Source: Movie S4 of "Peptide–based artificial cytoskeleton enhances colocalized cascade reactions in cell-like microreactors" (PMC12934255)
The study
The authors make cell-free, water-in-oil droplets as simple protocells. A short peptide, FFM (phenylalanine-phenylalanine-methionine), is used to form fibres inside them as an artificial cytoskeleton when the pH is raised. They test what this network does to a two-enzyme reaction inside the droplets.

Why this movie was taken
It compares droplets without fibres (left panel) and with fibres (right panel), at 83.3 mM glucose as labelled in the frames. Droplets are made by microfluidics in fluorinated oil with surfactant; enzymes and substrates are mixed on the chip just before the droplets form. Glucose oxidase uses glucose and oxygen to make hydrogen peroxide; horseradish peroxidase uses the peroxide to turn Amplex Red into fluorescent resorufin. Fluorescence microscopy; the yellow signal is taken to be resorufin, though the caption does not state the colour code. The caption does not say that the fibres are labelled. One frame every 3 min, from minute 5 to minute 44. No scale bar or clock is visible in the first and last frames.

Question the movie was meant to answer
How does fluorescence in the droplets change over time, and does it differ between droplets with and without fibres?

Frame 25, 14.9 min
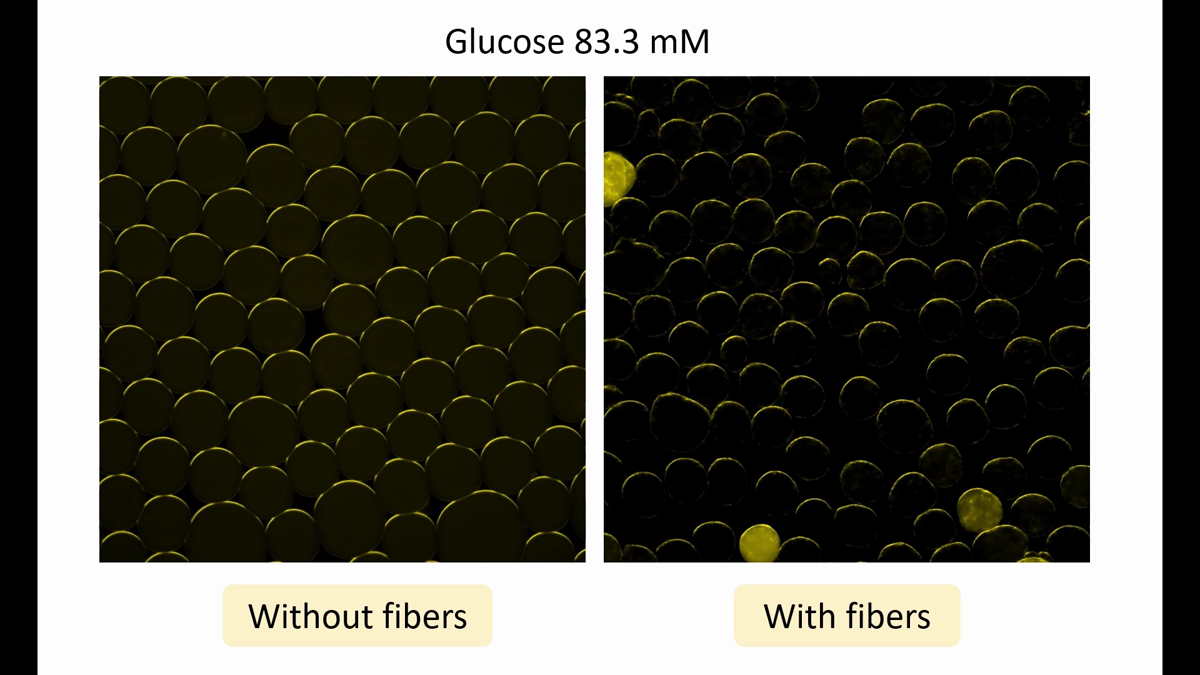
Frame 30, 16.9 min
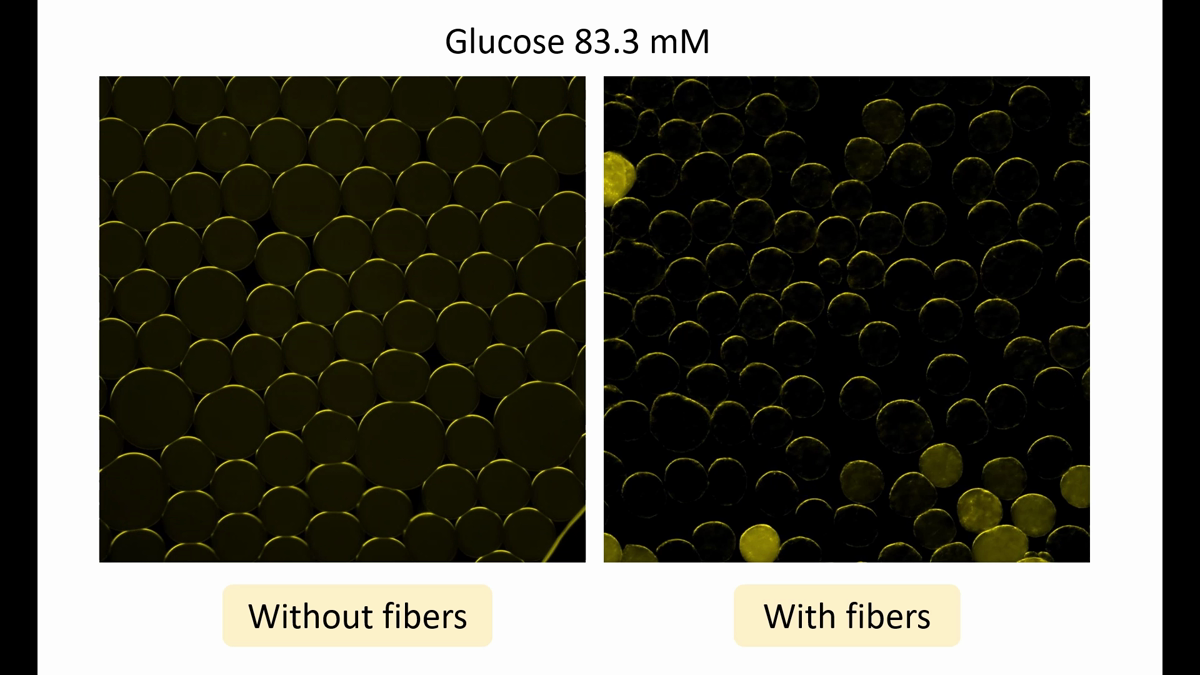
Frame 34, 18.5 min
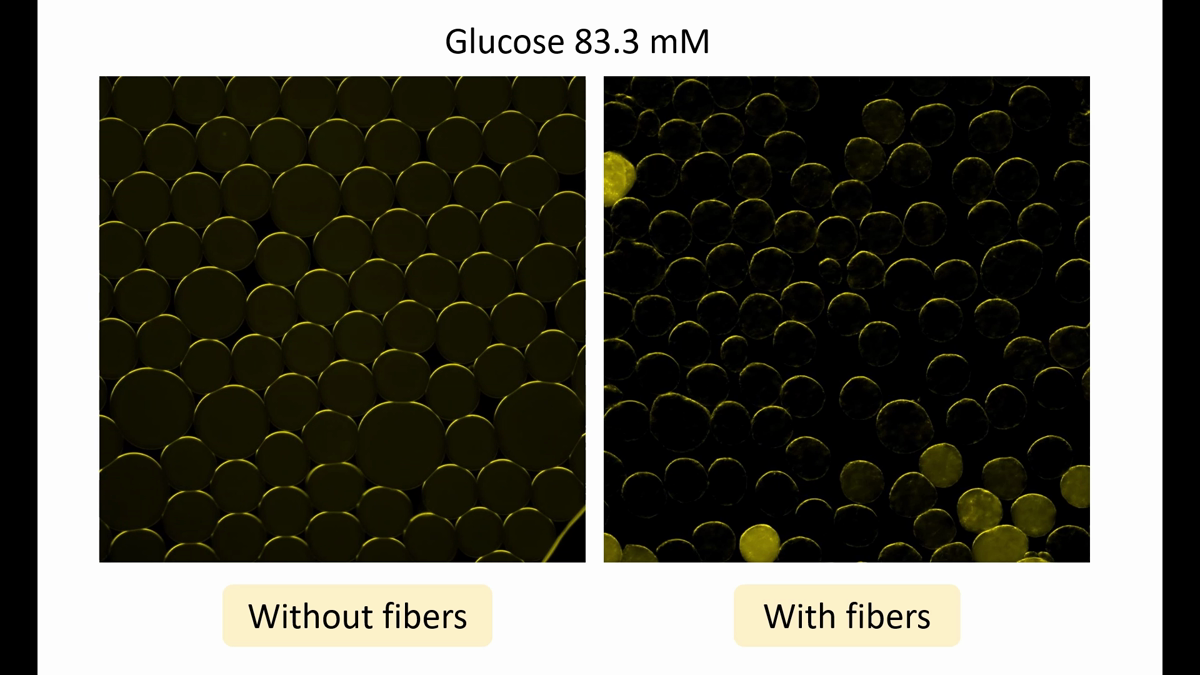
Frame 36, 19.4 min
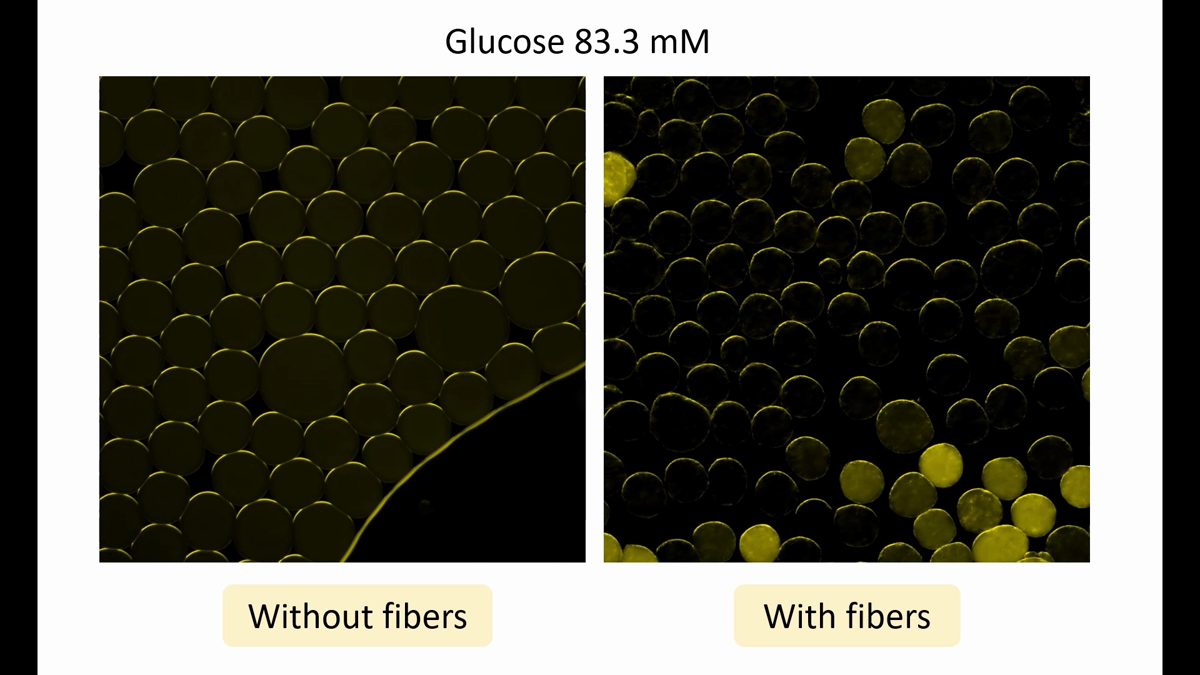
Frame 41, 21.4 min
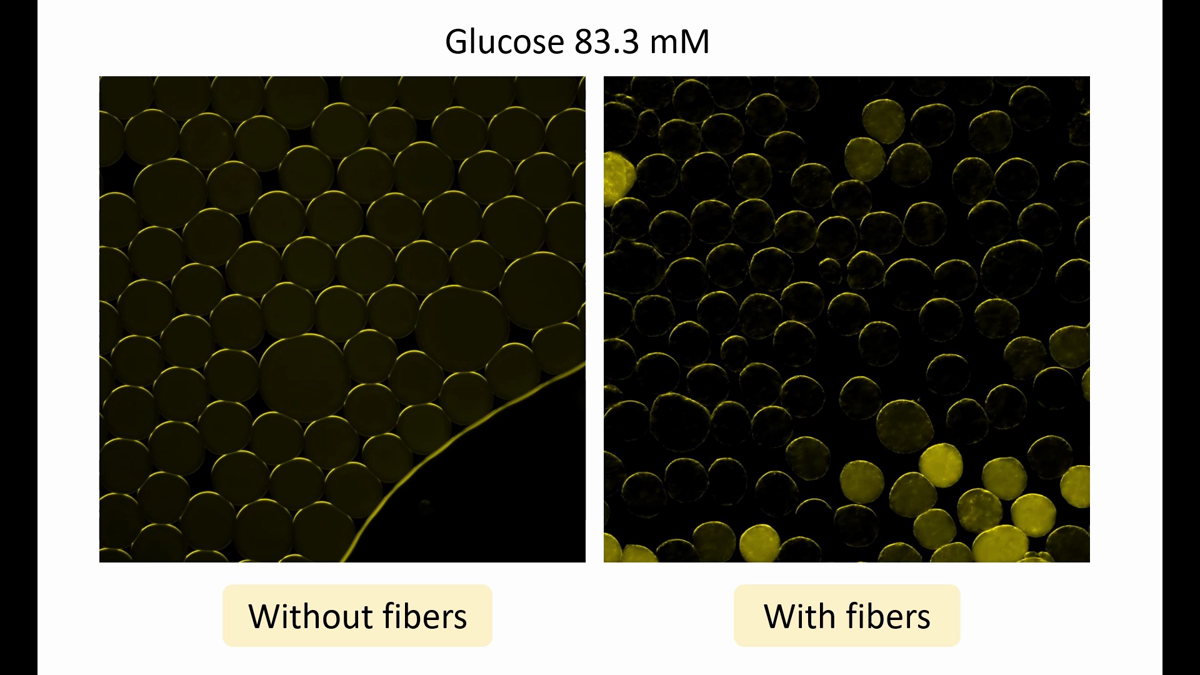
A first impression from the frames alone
Droplets switch on as a travelling front that starts in loosely packed regions near the field edges and ends in the crowded interior. Seen: faint signal at 14.9 min becomes foci by 16.9-19.4 min. A graded margin (bright, moderate, faint, dark) then moves inward from the lower cluster and the distant trio, and the fronts meet in the crowded region at about 36-39 min. Droplets separated by oil take part. Independent enzyme loading alone predicts scattered start times, not this order. Inference: a small molecule carried through the oil (peroxide, oxygen, an inhibitor or dye) may couple droplets, and crowded dark neighbours may act as a shared sink that delays one another. Light-driven oxidation of Amplex Red under centre-bright illumination would favour an early centre, which is opposite to the order seen, but the illumination profile is not known. Order of droplet production, with older droplets settling together, is the main dull alternative.

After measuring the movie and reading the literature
Enzyme droplets light up neighbourhood by neighbourhood
In five of five filmed fibre-containing droplet fields, nearby droplets brighten at similar times, and in the main movie each droplet switches on within about five minutes, but why neighbours agree is untested and crowding explains it beyond position in only one field.

Two parts of the first claim fail as general statements. Droplets with more room do not start first everywhere: once position is allowed for, crowding matters in 1 of 4 fields tested. Nor do edges always lead: Movie S3 starts in its interior. Coupling between droplets is not shown, and the decisive tests (remixing, dilution, filling order) cannot be done on these files.

What holds is the ordered switching. The movie has only 14 images, the first held for 23 frames, so the faint signal at frame 25 belongs to 8 min, not 14.9. Of 104 droplets, 3 are lit at the start. The other 101 wait, then rise in about 5 min whether early or late. Start times span about 11-36 min and are strongly clustered, with neighbour correlation 0.78 against a shuffled maximum of 0.16. Clustering appears in 5 of 5 fibre fields from 3 movies, weakly in S3. So in this movie the gradual average, about 13.5 min from 20 to 80%, is largely a staggered sum of sharper steps. The paper plots averages only.

In this movie, droplets with more contacts start later, even against spatially correlated surrogates. In the 31 µm panel of Movie S5, which shows the clearest front, the density link disappears after position is removed; in the 49 µm panel it reverses.

Does a lit droplet ignite its neighbours? Here the raw test says yes (p 0.008), but two of the three early-lit droplets lie in the early region, and the effect goes to -0.4 min (p 0.27) after a smooth surface. S3 shows none; 49 µm gives -2.1 min, p 0.13. Artificial advances of 2-4 min were detected, so strong ignition is unlikely and weak ignition remains open.

The lag belongs to the droplet setting: in bulk with fibres the reaction plateaus in about 30 s (Fig. S19). Brief exposure to pH 12, gas supply, or a slow acid or inhibitor change could each delay it. Dissolved oxygen alone should exceed the dye several-fold (established solubility). Light-driven oxidation has the wrong sign, and dye leakage is too slow.

I put exchange through oil and PDMS at about 40%, clustered loading or mixing at 35%, and relay at 15%. The nearest paper I opened reports gas crosstalk between such droplets. What is left as new is the hidden, clustered switch-on itself, as a description.

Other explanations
(1) Loading, age, or mixing composition (fibre, pH, enzyme) clustered by filling: about 35%. For: a smooth surface explains 69%; fronts enter from different sides in different fields; packing is not general. Against: all droplets are in the field by 5 min, so age alone cannot give an 11-36 min spread if the clock starts at mixing (not stated clearly).
(2) Relay, lit droplets igniting neighbours: about 15%. For: P(switch in 3 min) rises from 0.05 (no lit neighbours, 621 droplet-steps) to 0.75 (over 70% lit, 28), though any smooth lag map gives this; raw seed test in this movie significant (-6.4 min, p 0.006-0.008); residual contact correlation. Against: after a smooth surface the seed effect is -0.4 min (p 0.27; cubic -1.4, p 0.06; quartic -0.1, p 0.47), 3 seeds; S3 -0.4 min, p 0.50, 8 seeds; S5 49 µm -2.1, p 0.13, 10 seeds. Positive control: injected advances of 4 min (this movie, quadratic surface) and 2 min (S3, S5 49 µm, on top of the observed value) are detected, so strong ignition is disfavoured; a weak one of about 2 min is not.
(3) Light-driven dye oxidation: about 3%; dim regions first, local dose not measured.
(4) Resorufin leakage: about 3%; published exchange takes about 1 h or more.
(5) Other: about 4%.

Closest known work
Nearest opened: PMC7697390 (passages). Same: HFE-7500, PFPE-PEG surfactant, gas passing between droplets, effect of the droplet barrier density. Differs: ammonia and a pH dye, no enzyme switch or front in what I read.
PMC4735829 (opened, passages): resorufin exchange between droplets in fluorinated oil, set by surfactant and spacing, about 1 h or more. Same dye; passive levelling, not a switch.
Abstract only: PMC6778136, inter-droplet transfer of small molecules; PMC5196434, no proximity effect in GOx-HRP, pH proposed instead; PMC6658542 and PMC11469123, gradient or spatiotemporal responses in protocell arrays.
Left as new: the description that GOx-HRP droplets in this system switch sharply in spatially clustered order, hidden in averaged curves. Coupling is not shown. None of 8 searches of open-access abstracts found this.

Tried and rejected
Ignition by early seeds: raw effect in this movie (p 0.006-0.008) is lost after smooth position surfaces; none in S3 or significant in 49 µm; injected-effect controls pass. An earlier raw test in this movie also gave p 0.03 and S3 gave p 0.07 at the wider radius. Loose-first as a rule: lost or reversed in 3 of 4 fields. Edge-first: S3 opposite, rho -0.25. Centre-bright photo-oxidation: wrong sign. Saturation and drift: excluded here. Droplet area versus lag: rho 0.10. Front law: one 31 µm strip advances evenly, others do not; no law fitted. Unexplained: late droplets end brighter even with radius removed, rho 0.68. Limits: 49 µm droplets are 8 px apart, so glow from neighbours may inflate its local correlation; frame 51 jump omitted there; S3 clipped near black, which hides early signal. Cannot be run: remixing, dilution, filling order, oxygen or pH.

